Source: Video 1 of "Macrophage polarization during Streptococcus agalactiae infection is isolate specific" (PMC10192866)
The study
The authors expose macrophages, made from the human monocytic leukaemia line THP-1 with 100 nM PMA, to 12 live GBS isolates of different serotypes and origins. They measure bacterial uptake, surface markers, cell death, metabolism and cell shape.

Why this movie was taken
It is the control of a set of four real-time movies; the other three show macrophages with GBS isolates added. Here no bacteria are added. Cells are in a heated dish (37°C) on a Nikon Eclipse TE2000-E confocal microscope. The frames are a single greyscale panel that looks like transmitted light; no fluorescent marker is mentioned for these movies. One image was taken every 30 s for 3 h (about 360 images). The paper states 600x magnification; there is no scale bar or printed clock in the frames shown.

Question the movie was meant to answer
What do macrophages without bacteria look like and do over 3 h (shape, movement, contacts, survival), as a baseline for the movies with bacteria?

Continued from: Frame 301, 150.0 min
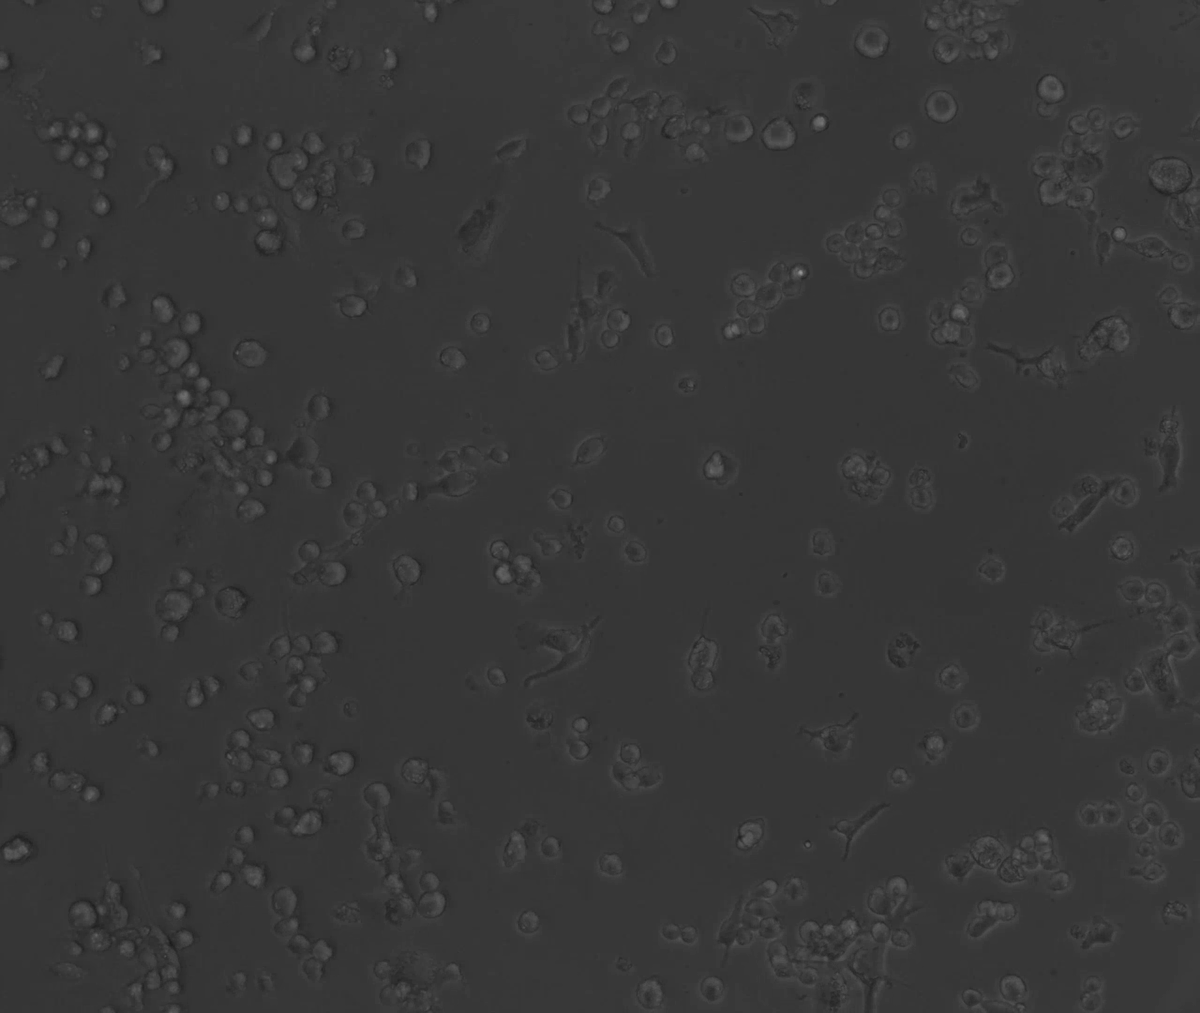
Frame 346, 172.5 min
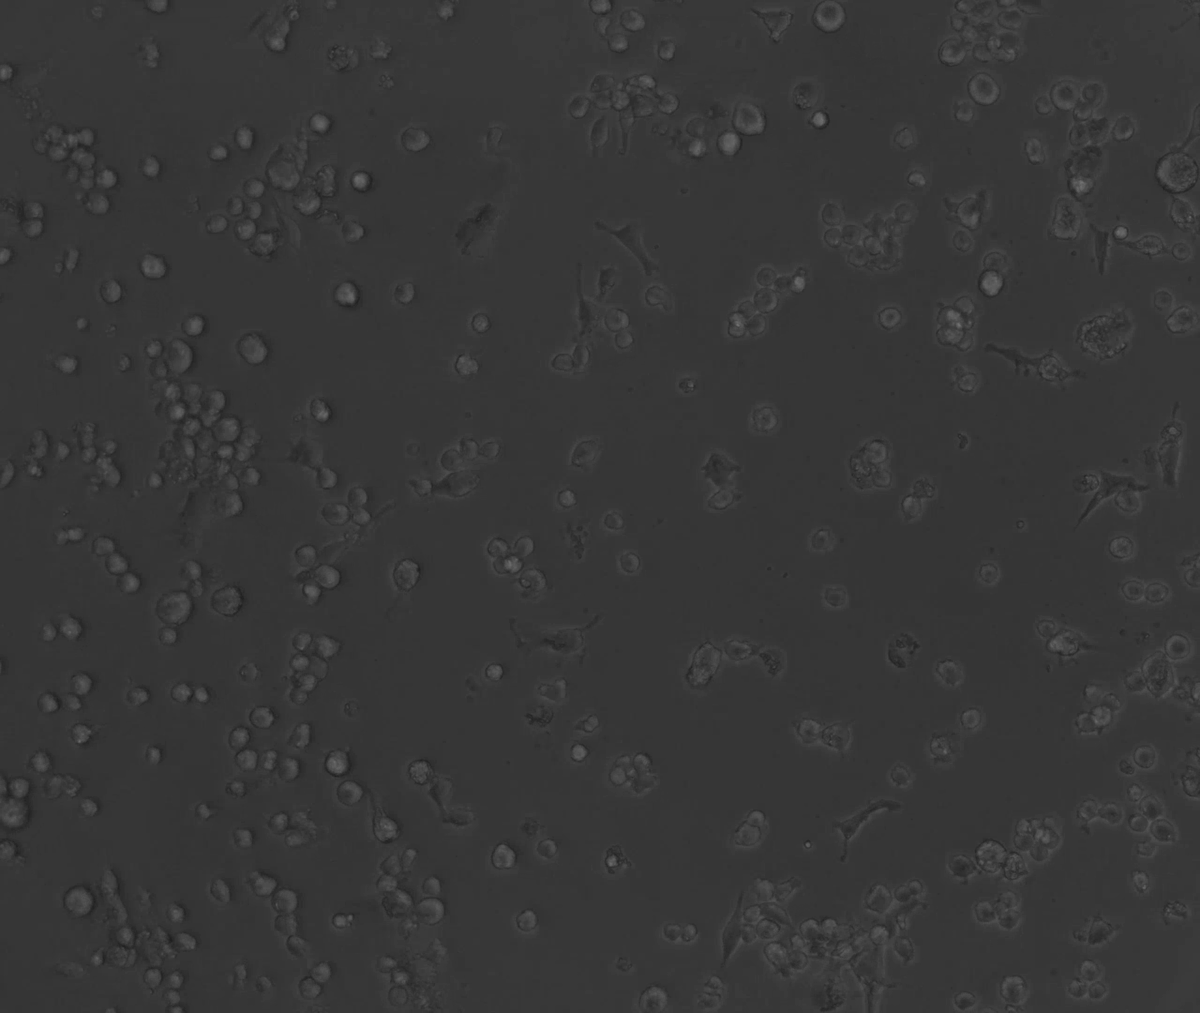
The uninfected macrophages can still spread and re-polarise almost three hours in, although another dies. Below centre, a round cell smooth at 151.5 min is broken into blebs and small bodies by 152.5; it keeps churning, then is a still cluster around a bright core by about 169.5. This resembles apoptosis, without a marker to confirm it.

Right of mid-field, the spindle that had lost its tail has a round cell docked at its blunt end from 152.0 to 157.5. When that cell leaves, the spindle holds a pointed process there and becomes a broad triangle by 161.0, probably through actin protrusion and fresh adhesions. At mid-field, a bright round cell rides on a flat ragged one until 157.5, then slides off beside it by 159.5, so its brightness came from stacking. Farther right, the lobed granular cell and its small neighbour become one wide, fringed disc; overlap, engulfment or fusion could do this.

Contacts remain transient: below the upper-right clusters, a ragged macrophage reaches a round cell by 154.0, holds it to about 158.0 and has let go by 159.5, becoming triangular later. Below centre, a living cell stretches between the mid-field pair and the dark remnant of a dead neighbour by about 165.0, and still does so at 172.5.

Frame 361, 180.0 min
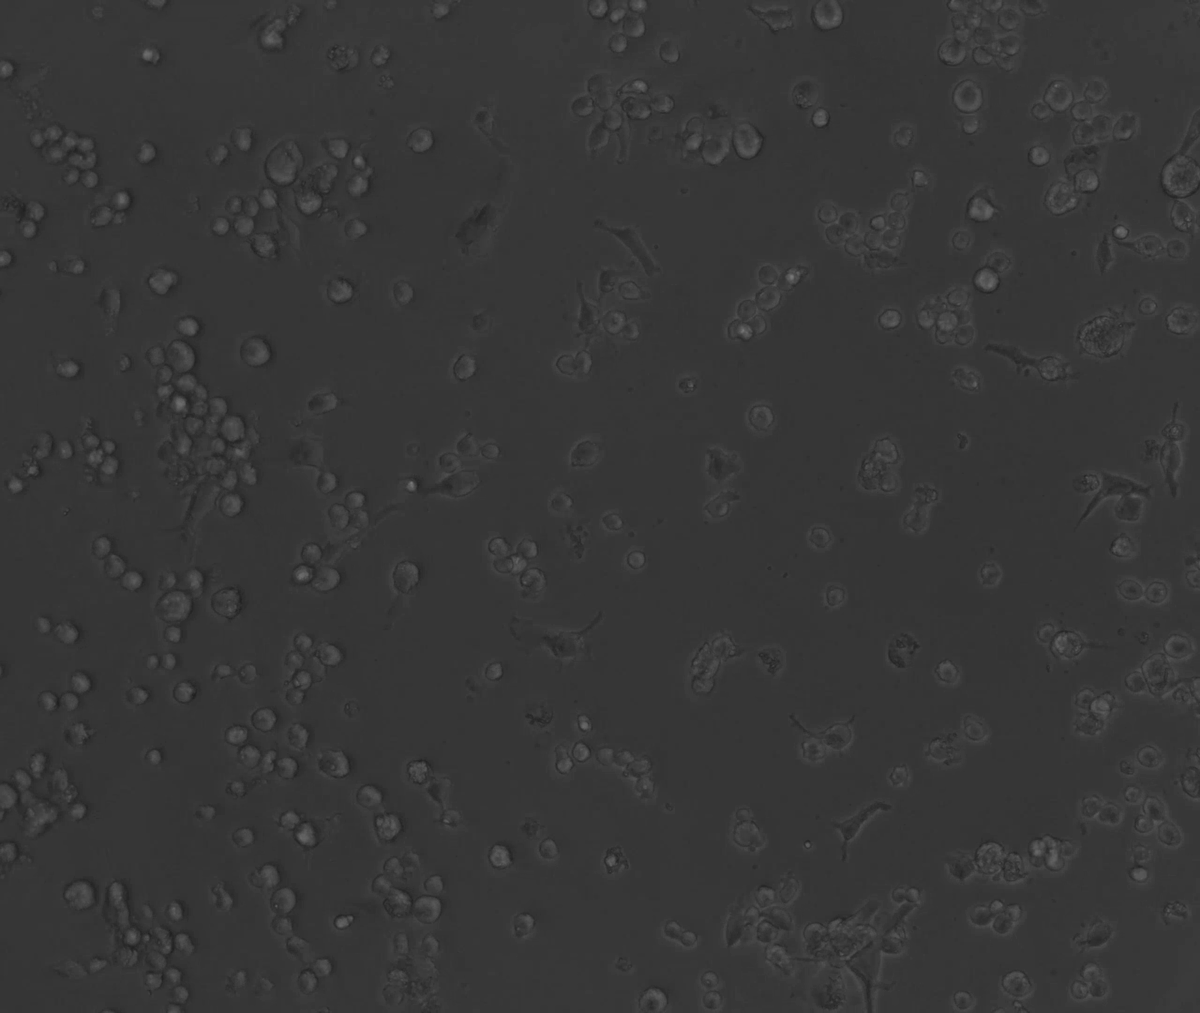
The surviving uninfected macrophages end the three hours still contracting, protruding and regrouping. Below the upper-right clusters, the triangular cell gathers into a rounder, thicker body by 174.0 min and stays compact apart from a pointed tip at 180.0, probably as contraction overtakes adhesion. To its lower left, a tight pile opens into a flat rosette of distinct round cells by 179.0, so its earlier bulk was mostly stacking.

Below centre, the bridging cell lets go of the dark remnant and draws in against the mid-field pair by about 178, while the remnant stays fixed. A cell farther right holds out two thin, horn-like processes, a sign of fresh actin protrusion. Near the upper-middle cluster, separate round cells come together in a row. The rebuilt spindle, the large fringed disc and the branched right-hand cell largely keep their shapes.

As a baseline, rounding, blebbing, clustering and detachment all occur without GBS, and so does some death: fragmented and collapsed cells remain as still debris at 180.0. These are few in a crowded field, but without a death marker quieter death cannot be excluded.

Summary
PMA-treated THP-1 cells behave as a mixed population: many stay compact and weakly spread, while others probably use actin protrusion, adhesion turnover and myosin contraction to keep reshaping. At 0 min, round cells in clusters lie among a few spindle-shaped or ruffled ones. By 3–11 min, spread cells are already cycling between flat and contracted forms within minutes. Longer polarised shapes appear at about 15–47 min, when a curved mid-field spindle also forms a lasting contact with a round neighbour. One large cell at lower left crawls from about 80 to 145 min, covering roughly eight of its own widths while nearby round cells hold still; sudden jumps by round cells fit drift better. Clusters join, stack and split throughout. Durable processes release at about 73–80 and 142–146 min, yet a spindle that lost its tail spreads again by 161 min. A few cells die, by breaking into lobes (39–40 and 152 min) or by collapsing to flat dark remnants (about 110–117 and 138–150 min). The rest keep protruding and regrouping to 180 min.

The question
The movie answers clearly for shape and contacts, and partly for movement and survival. Uninfected macrophages range from round to spindle-shaped, branched or ruffled, and most shape changes reverse (0, 11, 47, 107 and 180 min). Contacts last from minutes to over half an hour; two upper-right clusters form a chain at 107 min that is separated again at 180. A minority crawl, but drift complicates tracking. Most cells survive, but at least six in a field of very roughly 300 fragment or collapse without bacteria; without a death marker the mode is inferred and quieter deaths could be missed. Rounding, lumpy edges, blebbing, clustering, inclusion-like bodies and occasional death therefore cannot by themselves be attributed to GBS. The movie shows only one field.

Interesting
First, processes outlast changes in the cell body. One mid-field cell has an upper process in the 11, 47, 107 and 180 min frames while its body reshapes, and the tail tip of another cell stays put for about 70 min. Stable local adhesions could explain this; I am confident of the pattern, less of the cause. Live paxillin and actin imaging, with myosin inhibition, would test it.

Second, cells die in two different-looking ways. Some break abruptly into lobes and small bodies (39–40 and 152 min), as in apoptosis; others are almost still for minutes, then lose height and contrast within about a minute (114 and 149 min), as if the membrane failed. I am confident that these cells do not recover, less of the mechanism. Annexin V with a membrane-impermeant dye and a caspase inhibitor would separate them.

Third, apparent inclusions can be stacked cells. A bright granular mass right of mid-field builds up from separate round cells in the first minutes and strings out into separate bodies at 95–97 min, losing its brightness. Confidence in stacking is high for most of it, though engulfment of part is possible. Two-colour membrane labelling with z-stacks would decide.

